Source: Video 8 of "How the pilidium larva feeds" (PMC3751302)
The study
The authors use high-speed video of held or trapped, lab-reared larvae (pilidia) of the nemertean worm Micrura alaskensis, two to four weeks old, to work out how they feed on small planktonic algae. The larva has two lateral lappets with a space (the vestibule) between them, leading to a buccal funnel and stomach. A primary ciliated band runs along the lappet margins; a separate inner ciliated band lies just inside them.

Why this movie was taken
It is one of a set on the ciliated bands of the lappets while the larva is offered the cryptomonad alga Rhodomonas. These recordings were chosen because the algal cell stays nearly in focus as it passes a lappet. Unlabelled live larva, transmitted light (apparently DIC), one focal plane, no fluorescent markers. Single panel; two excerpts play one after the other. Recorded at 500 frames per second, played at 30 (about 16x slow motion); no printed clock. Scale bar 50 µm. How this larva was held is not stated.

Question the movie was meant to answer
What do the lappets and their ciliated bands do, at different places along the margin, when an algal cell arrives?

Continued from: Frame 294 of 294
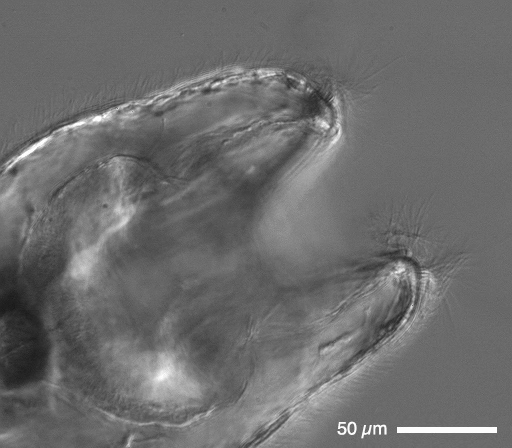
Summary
The larva feeds in two stages: marginal cilia bring algae around a lappet, then that lappet swings outward and the enlarging vestibule draws them in. Times are approximate, at 2 ms per frame, and labelling pauses (frames 105–120 and 245–260) lengthen later intervals. In the first excerpt, one alga rounds the nearer rim by 75 ms. Its lappet begins swinging near 92 ms, and within about 50 ms the mouth widens from 60 to 110 µm. Inflow carries the alga inside at up to 2.7 mm/s. The lappet then returns slowly while a second alga passes the opposite lappet uncaptured before the cut (frame 158). The first alga probably reappears deep in the vestibule, still moving inward.

The second excerpt starts with a narrow mouth. About 75 ms in (near frame 198), the opposite lappet swings instead, and by frame 230 both nearby algae are inside. Closure is under way by frame 265, one alga stays visible inside to the end, and the mouth is still about 81 µm wide when the movie ends. In both captures, a local bend, probably muscular, does what ciliary current alone did not.

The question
The movie answers this partly. Clear: marginal cilia carry algae around a rim (frames 1–38, 161–197), and the lappet nearest the algae then swings outward, drawing them in (47–82, 198–230). Either lappet can do this while the other stays nearly still. The long marginal cilia keep sweeping toward the vestibule before, during and after the swing, with no arrest. On the vestibular side, cilia lie flat on the swinging lappet and stand erect on the opposing one (labels, frames 121 and 265). From their position these are probably the inner band, which is known to beat outward during prey capture (PMC5655816). The change accompanies the swing: cilia drop from view on the swinging lappet at frames 50–56 and rise on the opposing one at about 64–72 and 206–215. Erect cilia may help retain prey, but no alga tests them.

Unanswered: what triggers the swing, whether prey is swallowed, and how other stretches of margin respond, since one focal plane shows only two rims.

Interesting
1. Ciliary posture follows which lappet swings. One signal may coordinate muscle with inner-band cilia on both lappets, probably through nerves, while leaving the marginal cilia beating. I am fairly confident of the pattern, but it rests on two events. Tests: record many captures, image calcium in both lappets, and block nerve transmission or muscle separately.

2. Closing expels no visible alga, and the one that can be followed moves inward as the lappet returns. At this scale viscosity dominates, so slow closure alone would not prevent a simple reversal of the inflow. Vestibular cilia moving prey inward, a screen of erect cilia, or a differently shaped return stroke could. Confidence in any one is low. Test: track beads in three dimensions during closure, with cilia beating or inhibited.

3. Before both swings, beating marginal cilia reach an alga in this plane, 5–20 ms ahead in the first excerpt and a few milliseconds ahead in the second. The uncaptured alga is reached the same way (frames 140–145), yet no swing follows in the remaining 25 ms or so. Contact may therefore be insufficient, or the larva may need to recover. Long, straight cilia that do not beat stand among the moving ones and may be sensory, like the single-cilium marginal cells of another pilidium (PMC3670813), but none is seen to bend. Confidence is low. Test: deliver algae and inert beads at controlled positions and intervals, filming the ciliary tips faster and in depth.

